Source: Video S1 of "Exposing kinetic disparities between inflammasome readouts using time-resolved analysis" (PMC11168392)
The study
The authors use a human macrophage model, THP-1-ASC-GFP cells differentiated with PMA and primed with LPS (500 ng/mL, 4 h). They add one of three NLRP3 inflammasome triggers (ATP, MSU or nigericin) and follow ASC-specks, cytokine release and LDH leakage over time.

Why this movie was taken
It is the live-imaging record for one trigger, 5 mM ATP according to the order in which the text cites the videos; no trigger is printed in the frames. The cells express the inflammasome adaptor ASC fused to GFP; a compact bright GFP speck is the readout for inflammasome formation. Two panels appear to show the same field: A, brightfield with GFP in green; B, apparently the GFP channel alone in greyscale. Widefield imaging, 10x objective, 37 °C, one image every 30 min for 21 h; the printed clock runs from 00:00 to 21:00 (h:min). The scale bar is in panel B; its label is too small to read with certainty.

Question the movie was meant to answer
Do ASC-GFP specks form after the trigger is added, when and in how many cells, and do the shape and movement of the cells change over the recording?

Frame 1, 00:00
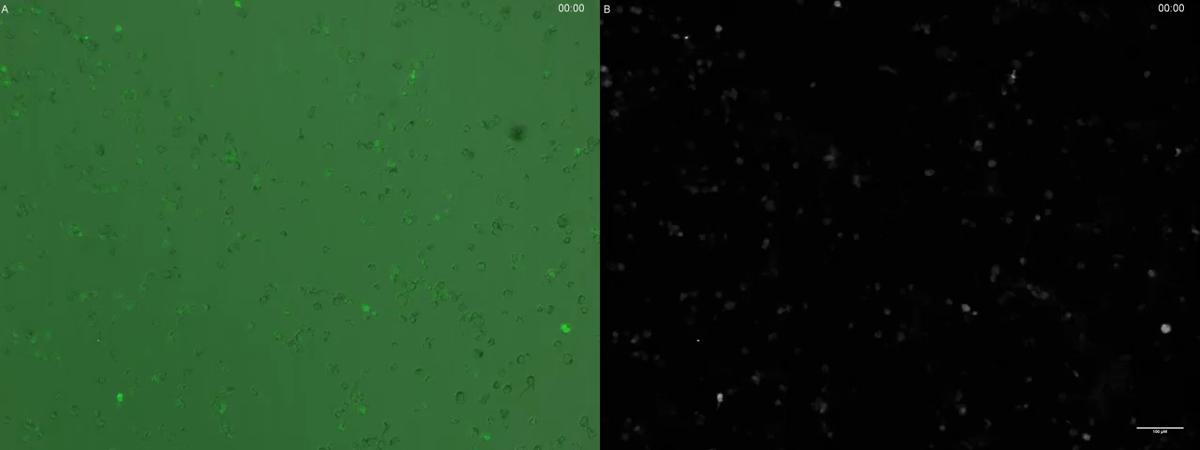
These are human THP-1 monocytes that PMA has pushed into a macrophage-like, adherent state and LPS has primed. In other work, priming acts through TLR4 and NF-κB to raise NLRP3 and pro-IL-1β, leaving the sensor stocked but inactive. If the trigger is 5 mM ATP, it should open P2X7 channels, and the resulting potassium efflux lets NLRP3 oligomerise and nucleate ASC. ASC then polymerises, usually into a single speck per cell that activates caspase-1. Caspase-1 matures IL-1β and cleaves gasdermin D, whose pores can lead to pyroptosis and LDH leakage. The movie asks when, and in how many cells, the ASC-GFP pool collapses into a speck, and what happens to those cells.

At 00:00 most macrophages still hold ASC in its resting, dispersed form: where GFP is detectable it mostly fills the cell body weakly, and many cells show almost none. A few are much brighter throughout, so reporter expression is uneven, perhaps because LPS induced it unequally. A handful of compact bright points could be early or spontaneous specks, but at 10x small rounded cells or debris could look similar. The cells are mostly rounded, single or in small clusters, with few obvious extensions; movement cannot be judged yet.

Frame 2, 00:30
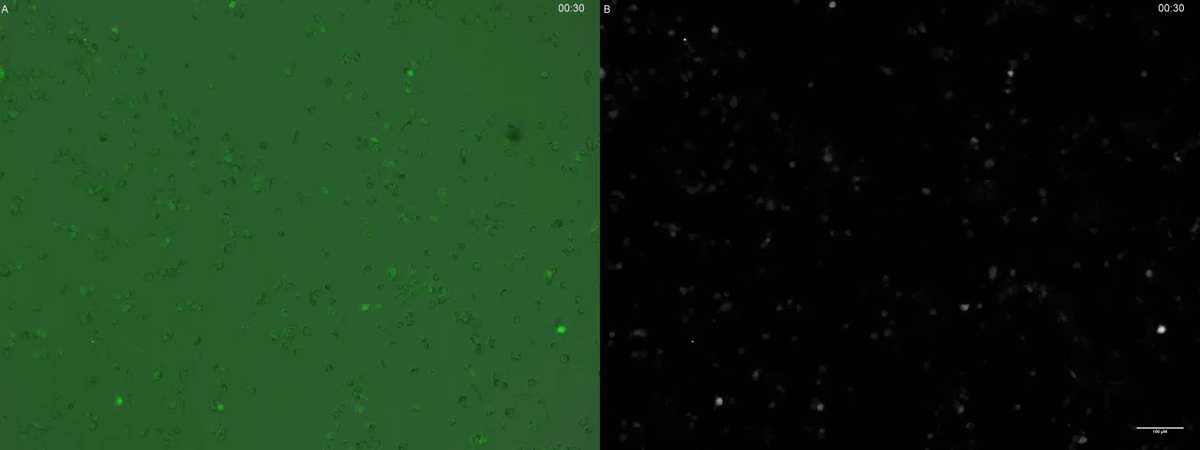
Over the first half hour, most macrophages still hold ASC as a dispersed pool. GFP remains spread through the cell bodies, and no broad wave of specks has appeared. The smallest, sharpest points, one near the upper edge of the field and one lower down, were already there at 00:00 and keep their place relative to their neighbours. They therefore cannot be counted as new responses, and could be spontaneous specks or debris. In one upper cluster the signal looks more compact, but a rounding or refocused cell would look the same at 10x.

In other work, ATP can drive potassium efflux within minutes and ASC specks within about an hour, so NLRP3 may already be engaging below what this readout detects. Low P2X7 expression or weak ASC-GFP could also delay or hide specks. A few cells shift slightly against their neighbours or change outline, but most remain rounded, with no obvious widespread swelling or lysis.

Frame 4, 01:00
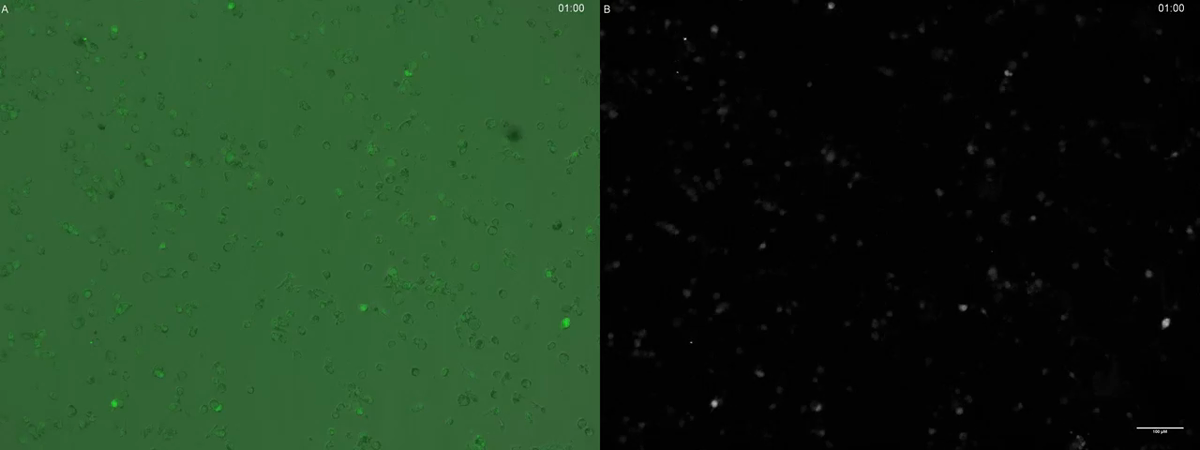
At one hour the macrophages are moving and regrouping more clearly than they are assembling inflammasomes. Near the middle of the field, several GFP-positive cells have drawn into tighter, irregular clumps, and a nearby group has changed from rounded to stretched outlines, while many neighbours stay round and separate. Actin-driven crawling and cell–cell adhesion probably account for this. ATP can also remodel macrophage actin through P2 receptors, but handling or settling after the addition could look the same.

ASC remains dispersed in most visible GFP-positive cells, but one weakly positive macrophage in the upper left now holds a small brighter point inside its still diffuse signal, so its ASC may be starting to condense. Another sharp point has appeared near the persistent one at the upper edge; it lies on a pale cell with no visible GFP beforehand, so it is a candidate speck from a low expressor, though drifting debris is possible. Any NLRP3 response is sparse so far, with no synchronous wave. A few pale, round cells could be swollen, but at least one was already faintly visible at 00:30, so they do not establish pyroptosis.

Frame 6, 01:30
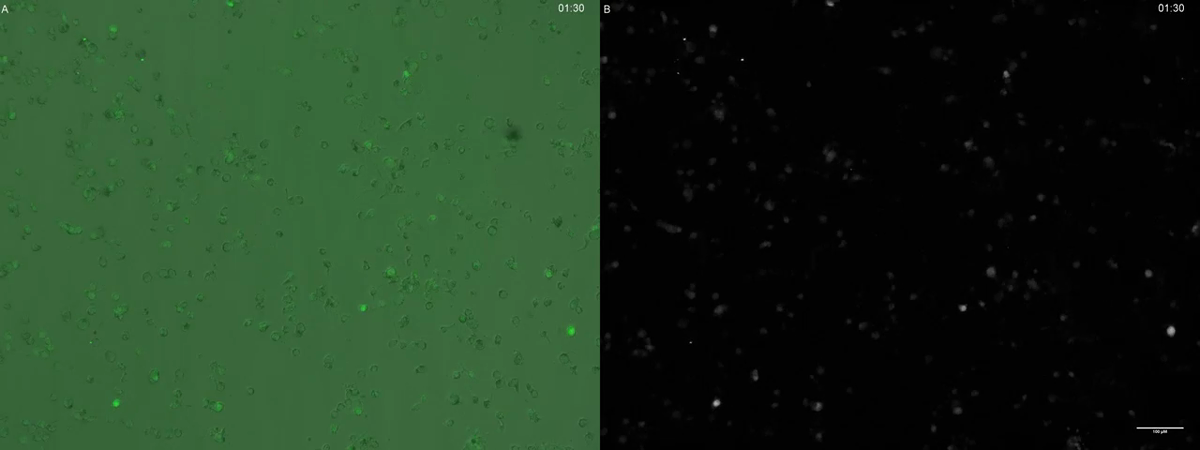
The first macrophage now completes inflammasome assembly, and its parent cell can be seen. The upper-left cell that held diffuse ASC-GFP at 00:00 and 00:30, with a small point inside it at 01:00, has lost its diffuse signal by 01:30; one intense focus sits at the edge of a dark, shrunken body in brightfield. This is the change expected when ASC polymerises on a single nucleating seed and draws in the dispersed pool. The shrunken body suggests the cell is dying, but nothing here reports caspase-1 or membrane rupture. The earlier sharp points nearby persist.

This is one cell among many. Most visible ASC is still diffuse, and the compact signal in the upper cluster has dimmed and the small bright central cell has not sharpened, making rounding or focus likelier than specks there. Meanwhile several cells near the middle of the field grow thin tails or processes and change neighbours within 30 min, probably by actin-driven protrusion and rear retraction. PMA-driven adhesion, LPS or P2-receptor signalling could each contribute, so movement does not by itself report NLRP3 activation.

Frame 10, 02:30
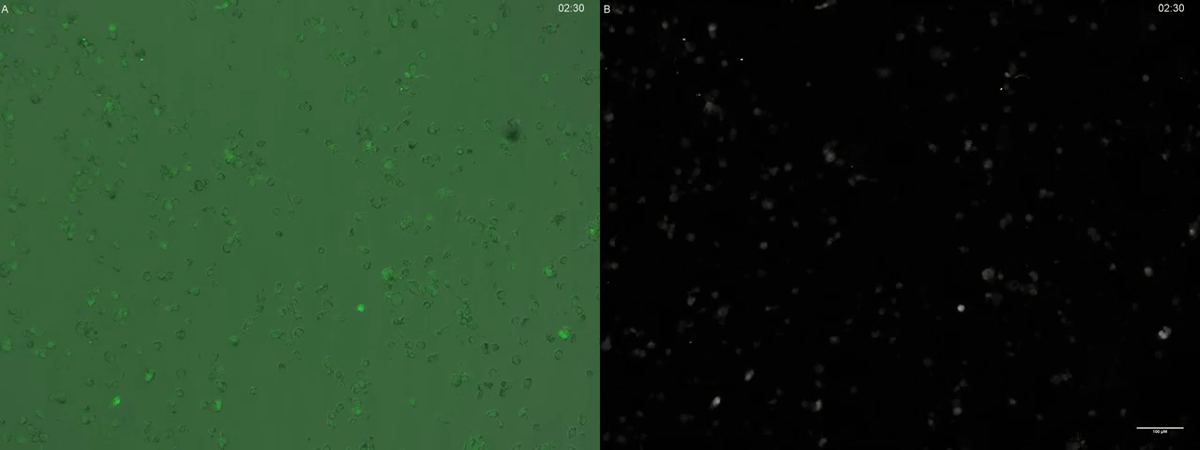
Two more macrophages assemble ASC specks, one per interval, still without a synchronous NLRP3 response. In the upper middle of the field, a weakly GFP-positive cell seen at 01:30 carries a sharp focus at 02:00 and most of its diffuse signal is gone by 02:30. In the upper left, a small GFP-positive cell that had crawled to its present place by 02:00 is replaced at 02:30 by a focus on an irregular dark body. With the 01:30 cell, that makes three conversions with a visible parent. Different P2X7 or NLRP3 levels between cells could explain the stagger.

Just above the 02:00 speck, a brighter macrophage dims and a thin fluorescent process shows beside it; spreading or focus could explain the dimming. The very bright cell near the right edge becomes irregular and two-lobed, and its signal spreads over a larger outline while its total GFP hardly falls. It is therefore reshaping or swelling rather than leaking ASC-GFP. Crawling continues elsewhere, most visible ASC stays diffuse, and there is no widespread lysis.

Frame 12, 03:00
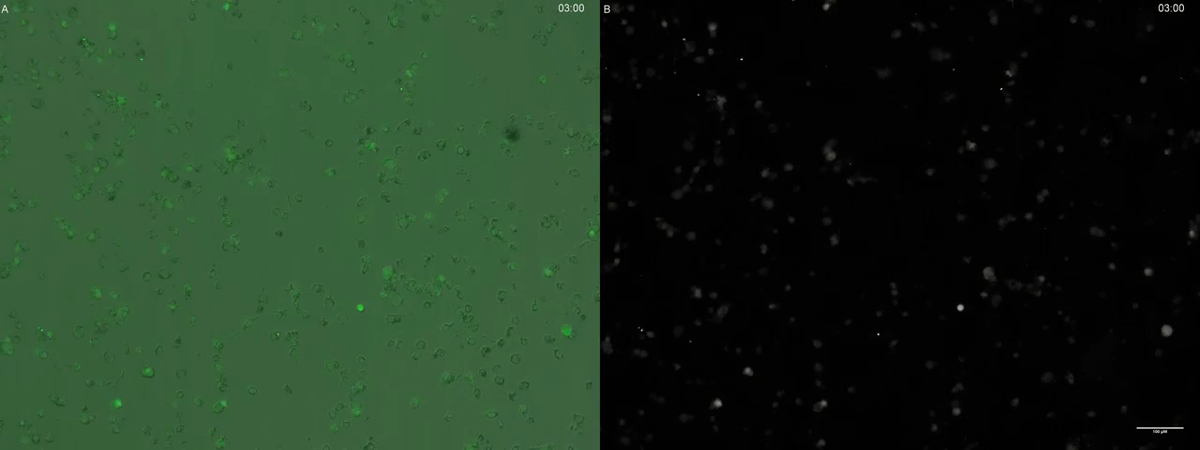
ASC specks are still accumulating a few cells at a time, and this interval adds two more conversions. In the lower middle of the field, an isolated macrophage with weak diffuse GFP at 02:30 holds a single focus at 03:00 and no diffuse signal, while its round body is still there in brightfield. In the lower left, an irregular, weakly positive cell group gives way to two close foci. ASC could have condensed in neighbouring cells there, but one speck in pieces, or fragments of one dying cell, would look similar. The upper-left and upper-middle specks persist. That brings the conversions with a visible parent to about five, and most visible ASC remains diffuse.

The very bright cell near the right edge is a single large, round body again, which argues against division. Its outline is now about a third larger than at 01:30, yet its total GFP is nearly unchanged: it has spread or swollen with its membrane still holding ASC-GFP. Elsewhere the macrophages keep crawling and regrouping, and one trails a longer thin process toward a neighbour, probably a retraction fibre or tether.

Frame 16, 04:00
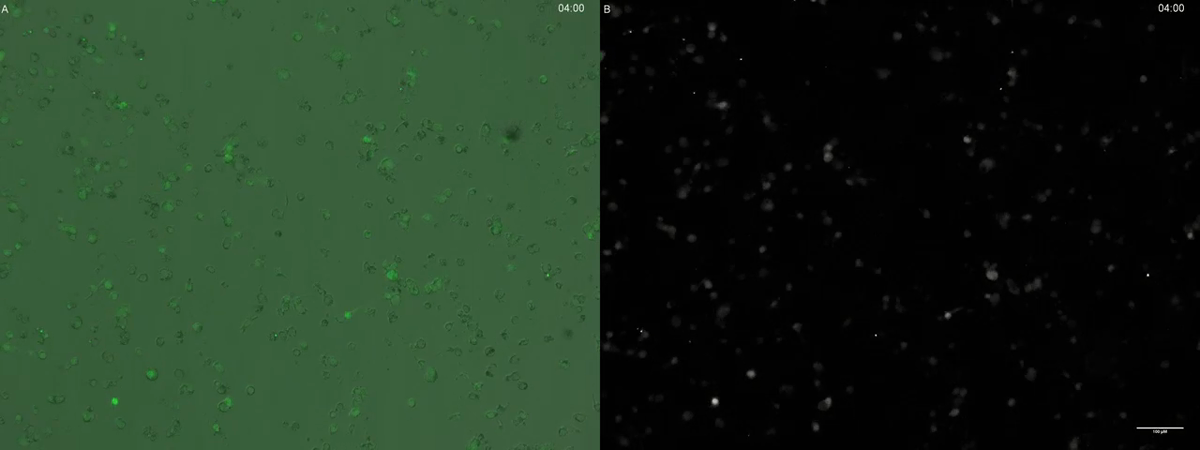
One macrophage near the right side of the field now gives the most striking inflammasome assembly so far. At 03:00 its ASC-GFP filled a bright, round cell body; by 03:30 the diffuse signal is gone and a single intense focus sits in its place, persisting at 04:00. The collapse was complete within one 30-min interval, as expected when ASC polymerises on a nucleating seed. Lysis could also have removed any unassembled ASC. At 04:00 a weaker cell near the upper-left corner follows: round at 03:00 and ragged at 03:30, it is now a focus with a faint fragment beside it. Conversions with a visible parent now number about seven.

The very bright cell further down took another route. After enlarging with its GFP retained to 03:00, it lost all of it by 03:30 without leaving a visible speck, and a blurred, dark, granular body stays in place. Swelling followed by abrupt loss points to membrane rupture, though a speck out of focus could be missed.

Elsewhere, the lower-left and lower-middle foci persist, while most macrophages keep diffuse ASC. The small bright central cell crawls away trailing a thin tail, so it was probably rounded and alive.

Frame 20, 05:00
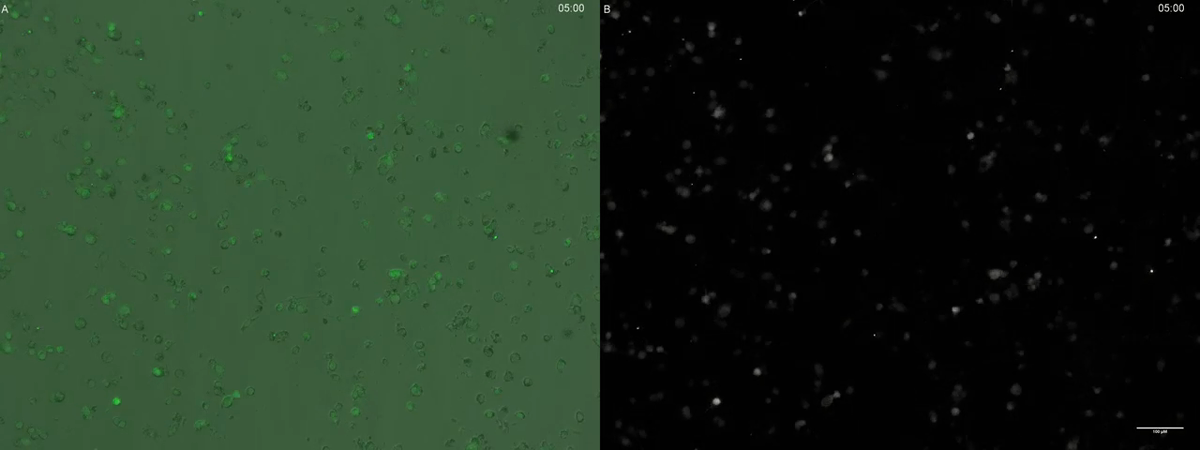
Another macrophage on the right side of the field shows its resting ASC pool giving way to a speck, again as an isolated event. Two overlapping cells hold diffuse GFP there at 04:30; at 05:00 one is still diffuse, and beside it an intense focus sits on a dark, shrunken body where the other lay. This repeats the earlier conversions, supporting rapid, all-or-none ASC polymerisation in each cell but variable timing between cells, even between neighbours in contact. Loss of unassembled ASC through membrane rupture may contribute. The 03:30 speck nearby persists, drifting only slightly. That makes about eight conversions with a visible parent.

In the upper left, a weak second point beside the 04:00 speck at 04:30 probably belongs to the same cell remnant, and another point at 05:00 lies where only a thin GFP-positive process ran before, so it stays a candidate. A compact bright body at the upper edge trails a long thin process at 05:00, so it is a crawling cell that has moved into view, not a speck. The lower-left foci draw together but stay bright.

Elsewhere, macrophages stretch and round up again while keeping diffuse ASC, consistent with reversible cytoskeletal remodelling rather than pyroptosis.

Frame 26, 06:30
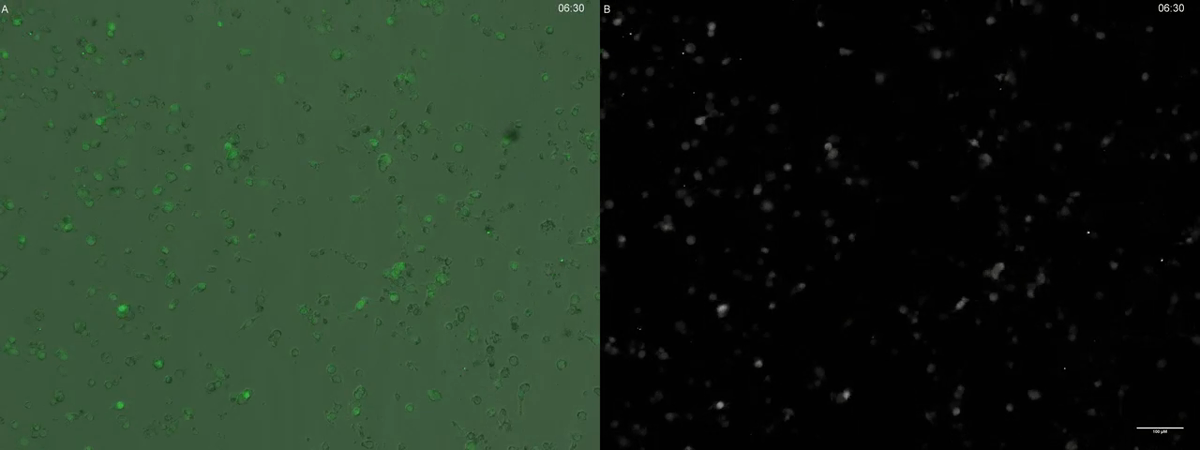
Inflammasome assembly continues at a trickle, now in weakly GFP-positive macrophages that are easy to overlook. Near the left edge, a very dim cell present to 05:30 becomes a small elongated focus at 06:00. In the upper left, a dim cell pressed against a brighter one is replaced at 06:30 by a sharp focus, while its bright neighbour keeps its ASC diffuse. That takes the conversions with a visible parent to about ten. A further point in the lower right at 06:30 lies near where a faint stretched cell was, and remains a candidate.

Formed specks are not fixed in place. The 03:30 speck dims at 05:30 and by 06:00 has jumped clear of its old site, the 05:00 speck comes to lie against a weakly fluorescent cell, and the lower-middle speck is displaced and dimmer beside a moving macrophage. Crawling neighbours probably push or carry them.

Most macrophages keep diffuse GFP and remain motile. In the upper left, a cell that is round at 05:00 stretches out a long tail by 05:30, shortens by 06:00 and is round again at 06:30, probably one cycle of protrusion and rear retraction. Two lower-left neighbours press into one brighter body, which overlap explains better than ASC condensation.

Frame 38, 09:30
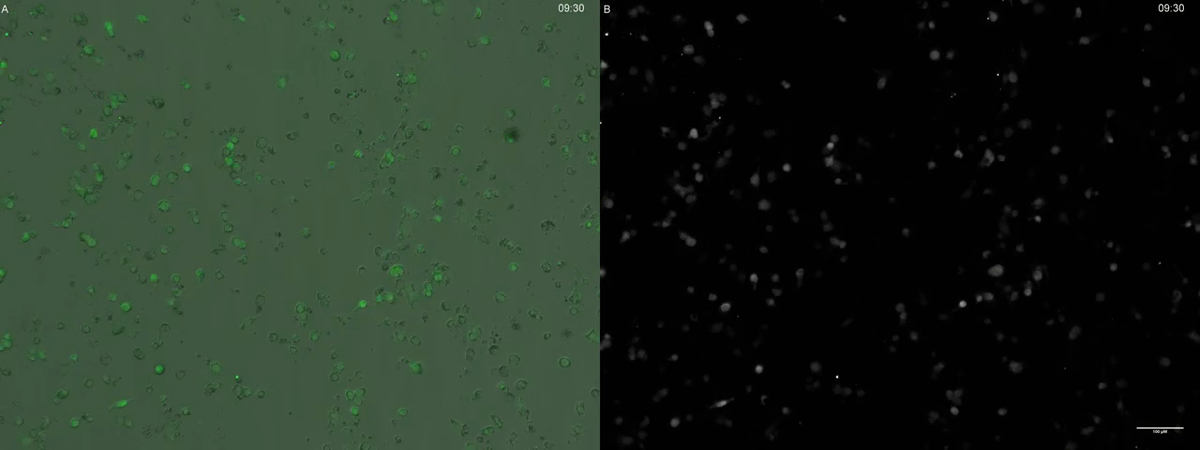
Inflammasome assembly goes on, with three more conversions in three hours. In the lower middle of the field, a bright macrophage full of diffuse ASC at 06:30 has moved and is dimmer at 07:00; by 07:30 a single intense focus replaces it and persists. At 08:30 a weakly positive upper-left cell becomes a focus, and at 09:00 so does a small, ragged GFP-positive body toward the upper right. A bright body near the upper-left corner also shrinks from 08:00 to a compact, mobile point, probably a speck in a cell remnant. Another cell in the upper middle breaks into a row of small round bodies by 07:00, two with bright foci: this resembles apoptotic fragmentation, so those foci need not be inflammasomes. Conversions with a visible parent now number about thirteen.

The 05:00 speck on the right meets a different fate. From 07:00 to 08:30 it rides on a macrophage with diffuse GFP, and by 09:00 it is gone while that cell remains. Uptake and degradation are possible, as are loss of contact and defocus. The 03:30 speck persists, dimmer.

Most macrophages keep diffuse ASC. The merged lower-left body is two separate cells at 07:00, which confirms overlap. A stretched central cell becomes compact and bright by 09:30, but rounding could explain that.

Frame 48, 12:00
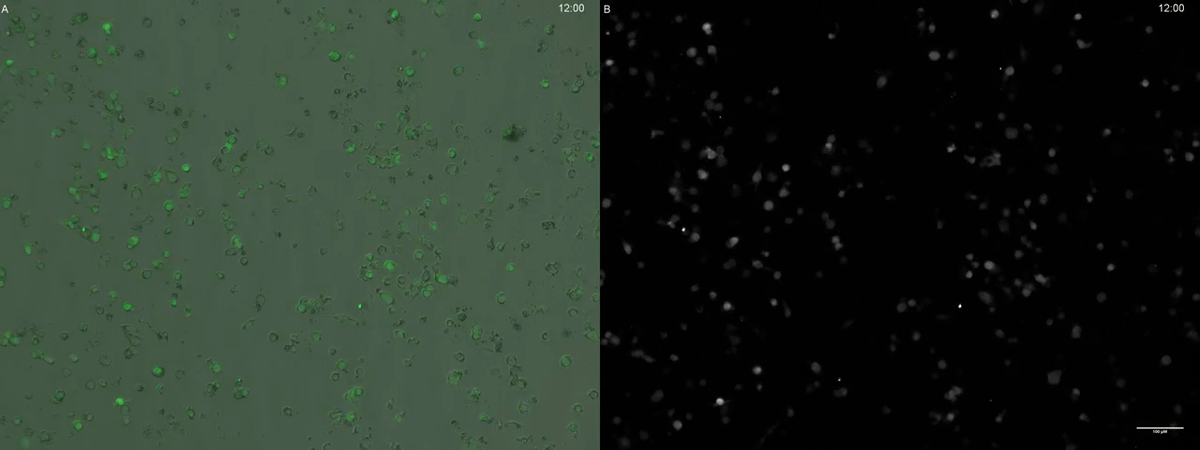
Two more macrophages have collapsed their ASC pools into specks, bringing the conversions with a visible parent to about fifteen and extending the staggered response to 12 hours. The central cell that looked compact and bright at 09:30 is still compact, with a thin tail, at 10:00, and by 10:30 a single intense focus holds its place, persisting to 12:00. I offered rounding as enough to explain that brightening, but the cell was in fact close to converting. Its total GFP stayed level from 09:00 to 10:00, so it had drawn in rather than made more ASC; whether it was rounding first or already concentrating ASC, 30-min sampling cannot say.

In the left-hand group, two touching cells both carry diffuse GFP at 11:30. At 12:00 one is replaced by a bright focus while its neighbour keeps its diffuse ASC, so again even cells in contact need not respond together. Differences in NLRP3 or P2X7 levels could explain this.

The 07:30 lower-middle speck dims but remains, perhaps through defocus or slow disassembly. Most macrophages keep diffuse GFP and go on crawling. The tailed lower-left cell is rounded and bright by 12:00, which alone does not show activation.

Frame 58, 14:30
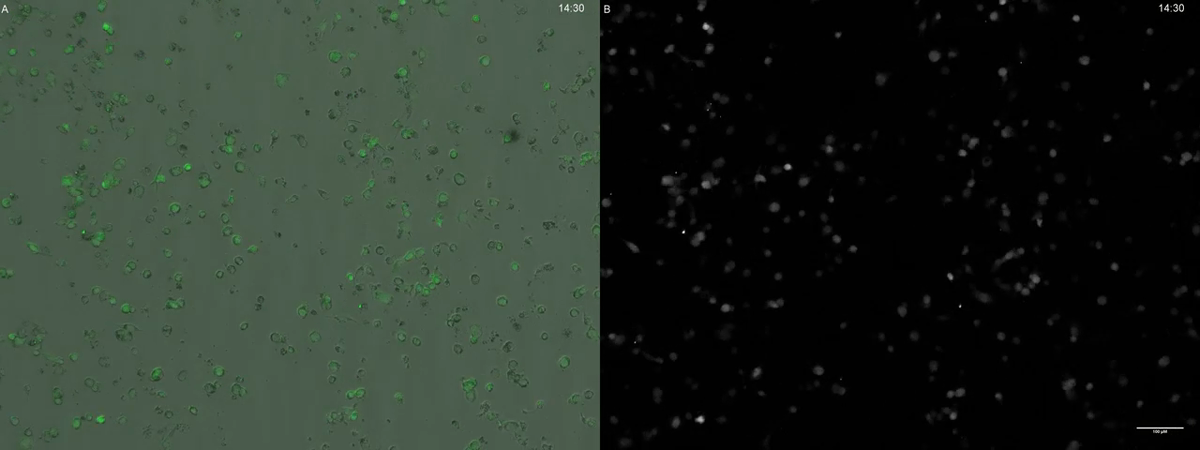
One further conversion with a visible parent comes at 13:30, about the sixteenth: in the lower left, a dim macrophage that held its place with diffuse ASC through 13:00 carries a single focus instead, and its body is still visible in brightfield. Several weaker foci also appear. In the upper left, two or more points arise by 13:00 in a weakly positive cell that keeps some diffuse signal, so they may be fragments of a dying cell rather than one inflammasome. A point near the left edge at 13:00 and another in the left-hand group at 14:00 each lie where an extremely faint body was, which fits cells expressing little ASC-GFP.

The 12:00 speck in the left-hand group stays intense, and the neighbours around it have not converted after 2.5 hours. In other work, released specks can be engulfed and seed ASC in the recipient cell (PMC9174887). The 09:00 speck is now drifting, on a scrap of dark debris, toward a spread macrophage in the upper right that keeps diffuse ASC. The central speck from 10:30 dims, perhaps through defocus or slow loss of ASC.

Most macrophages keep diffuse GFP and go on crawling, with several in the right-hand cluster now stretched into an arc. The bright lower-left cell shows no collapse to a speck, which favours rounding.

